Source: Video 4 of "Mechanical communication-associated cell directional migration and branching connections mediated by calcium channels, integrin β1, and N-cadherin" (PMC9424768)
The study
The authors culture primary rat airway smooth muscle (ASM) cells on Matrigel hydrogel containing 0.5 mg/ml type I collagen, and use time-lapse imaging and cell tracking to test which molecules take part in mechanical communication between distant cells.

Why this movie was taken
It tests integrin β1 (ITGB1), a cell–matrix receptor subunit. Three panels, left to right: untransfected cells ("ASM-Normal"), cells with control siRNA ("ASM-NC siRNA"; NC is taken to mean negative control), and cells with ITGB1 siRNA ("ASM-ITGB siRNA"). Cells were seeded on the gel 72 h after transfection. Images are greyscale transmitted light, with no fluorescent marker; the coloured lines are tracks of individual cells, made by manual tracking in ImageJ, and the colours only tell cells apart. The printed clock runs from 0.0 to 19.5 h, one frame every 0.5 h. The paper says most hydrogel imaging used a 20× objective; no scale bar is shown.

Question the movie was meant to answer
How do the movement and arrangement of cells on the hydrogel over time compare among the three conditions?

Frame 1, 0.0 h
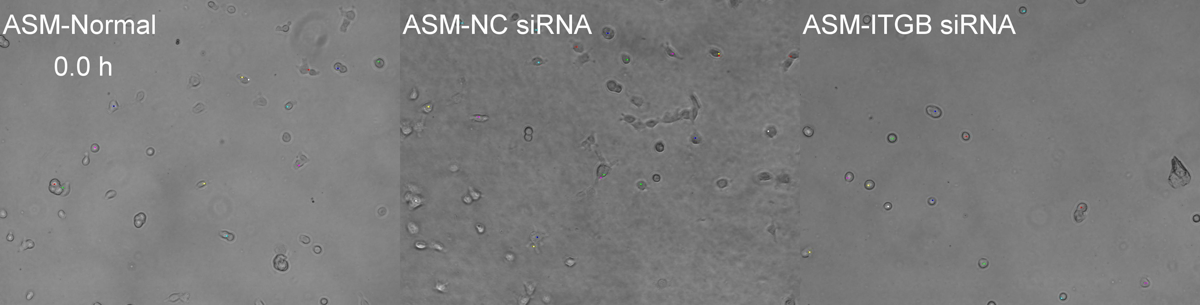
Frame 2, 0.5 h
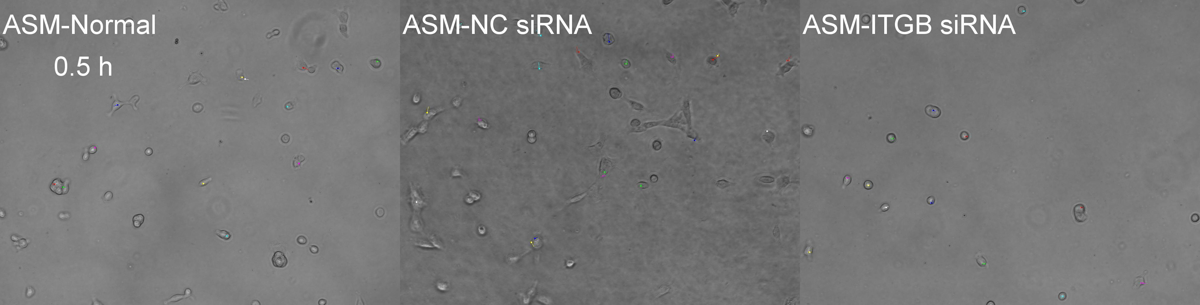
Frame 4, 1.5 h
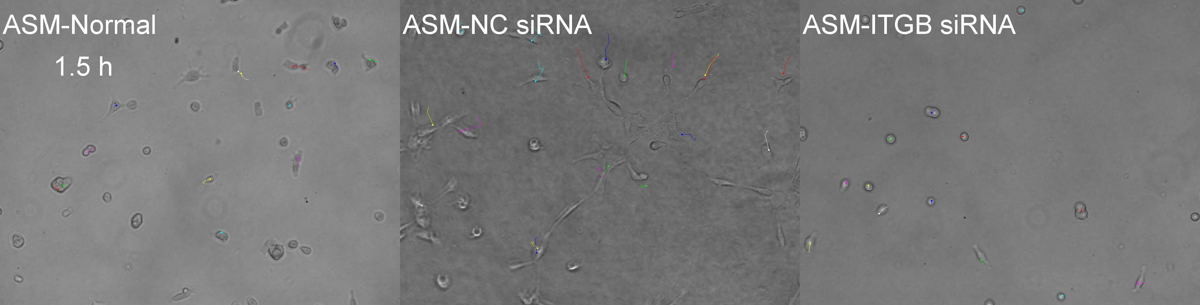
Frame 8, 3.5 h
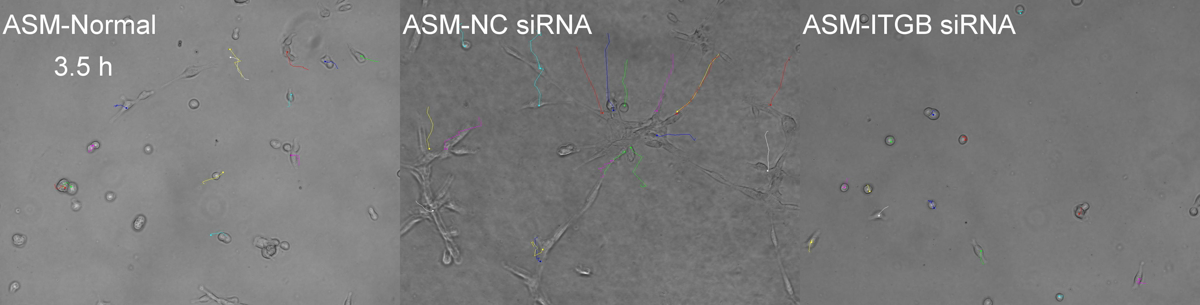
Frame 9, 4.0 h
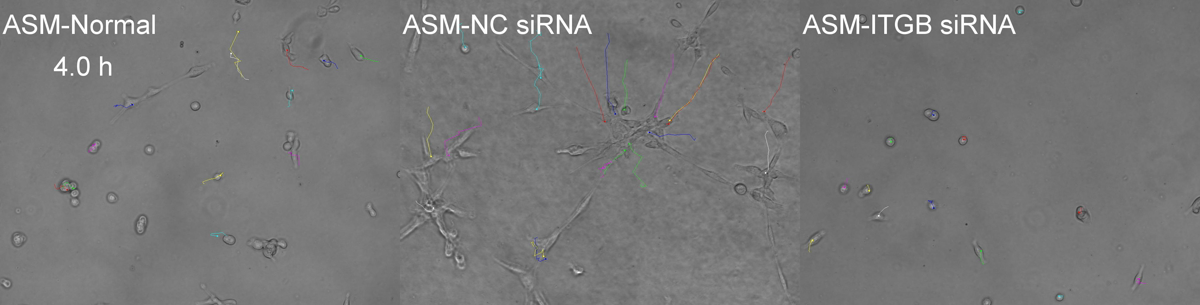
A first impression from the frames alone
A cell that stayed round for about 10 h spreads within an hour of contact with a spread clump. Seen: this single cell stays round and shifts by less than about one diameter from 0 to 10 h. At 10.5 h the clump's arm reaches its side, and the cell becomes teardrop-shaped with its tail toward that arm. At 11.0–11.5 h it is a tapered member of the clump. My earlier notes treated this body as a cell stretching out of the clump, but the isolated round cell vanishes from its old place just as the teardrop appears. Inference: spreading was not simply slow, because contact, local tension or matrix deposited by the neighbour may have switched it on. If so, round cells are adhesion-competent but waiting, and sparse ITGB1-siRNA cells could stay round partly because nothing touches them.

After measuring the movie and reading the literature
Round cell spreads when reached, others spread untouched
One muscle cell that sat round on a soft gel for ten hours stretched out as a neighbouring clump reached it, but in two other untreated recordings 9 of 14 round cells stretched with no visible touch, so touch is not needed in general.

The event is real, and it is one cell. In the untransfected panel it stays round from 0 to 10 h, with axis ratio 1.03-1.19 and a net shift of 11.7 px against a diameter of about 14 px. A neighbouring clump closes on it: the gap falls from 23-24 px at 8 h to 3-5 px at 10.5 h. At 10.5 h a teardrop sits 3.2 px from the cell's last position, tail toward the clump; by 11-11.5 h it is a tapered member. The clump's arm is a separate body, so the first reader's revised identity is right. Approach and shape change share one half-hour step, so their order is unknown.

What could not be tested comes first. Gel movement, adhesion and deposited matrix were not imaged, and no blinded hazard comparison was made. Within this panel the evidence leans toward the first reader: 0 of 6 followed round cells clearly spread as lone cells well before a neighbour arrived, and cell C repeats the pattern.

As a general rule, however, touch is not required. Among single cells round or nearly round at 4 h in the untreated panels of Movies 2 and 3, 6 of 9 and 3 of 5 elongated or protruded with no visible contact. These are counts by eye, and thin or off-field contacts could be missed. In the ITGB1-siRNA panel some cells also elongate alone, so absence of contact does not by itself explain the round ones; knockdown was partial, about 0.6 of control mRNA (Fig S3A).

Whether touch is sufficient is unsettled. Two of 5 contacted round cells (A, C) changed within about an hour; 3 of 5 (B, E, F) stayed rounded for 2-4 h. But E and F darken and may be unhealthy, and B is hard to follow inside the clump.

The best account for A is variable delay in spreading, with an approaching neighbour setting direction and perhaps timing. Tension through the gel is inferred only; touch, coincidence and passive pulling remain possible.

The source paper reports trajectories, speed and branch length, not spreading time or contact timing. The general phenomenon is published: hMSCs seeded round on soft gel polarise toward non-touching neighbours and form networks (PMC5933002), and closeness or molecular contact modifies stiffness-set shape (PMC2711623). What is left is one more example in a different cell type: well observed, but of low interest.

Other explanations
1) Touch itself (for example N-cadherin) or matrix laid down by the neighbour switched A on. For: A and C change within about 1 h; 0 of 6 cells in this panel clearly spread alone first (D only after becoming a touching pair, probably by division). Against as a general rule: 9 of 14 uncontacted spreaders in Movies 2 and 3. Not excluded for A: about 18%. 2) Coincidence of a slow independent spreader. For: late lone spreading is common in Movies 2 and 3. Against: tail points to the arm. About 12%. 3) Passive pulling-out of a still unspread cell. For: single tail toward the clump, quick drawing in. Cannot be separated at 0.5 h sampling without an adhesion marker; about 8% alone. 4) Mistaken identity or focus artefact. Against: 3.2 px continuity, separate clump arm, neighbour B unchanged in the same frame. About 2%. Side claim that sparse ITGB1-siRNA cells stay round because nothing touches them: several elongate alone, some by 2.5 h, but some never do; knockdown is partial (about 0.6 of control mRNA, Fig S3A), so individual cells may retain the integrin. Density could contribute; untested.

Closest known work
Nearest: PMC5933002 (opened, passages): on soft polyacrylamide, hMSCs seeded round and isolated spread preferentially toward non-touching neighbours within hours and form strings and networks; below 100 um separation they were three times more likely to polarise toward the neighbour than stay round; linked to traction-induced local stiffening. Same: round cells, neighbour-directed spreading, networks. Differs: cell type, gel, population result. PMC2711623 (opened, passages): cells keep stiffness-set shapes (round on soft linear gels) unless very close or in molecular contact; on fibrin, neighbours are sensed hundreds of um away. Differs: fibroblasts and hMSCs, fibrin. PMC11118126 (opened, passages): same group and gel, alpha-catenin and Piezo1; nothing on round-cell timing in the passages read. PMC6369430 (abstract only): kinetics of the onset of spreading. Left as new: only this example in rat ASM cells on Matrigel-collagen, with the timing of one event.

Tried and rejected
Teardrop came from the clump: rejected. Focus or field shift: rejected (B unchanged). Contact required in general: rejected by 9 of 14 counted cells in Movies 2 and 3, though not within the main panel (0 of 6). Contact always enough: disfavoured (3 of 5 not), but E and F may be unhealthy and B is uncertain, so my earlier firm statement was withdrawn. Automated tracking failed once cells joined clumps; contacted fates are by eye. Field drift was computed but its output was cut off and is not used.

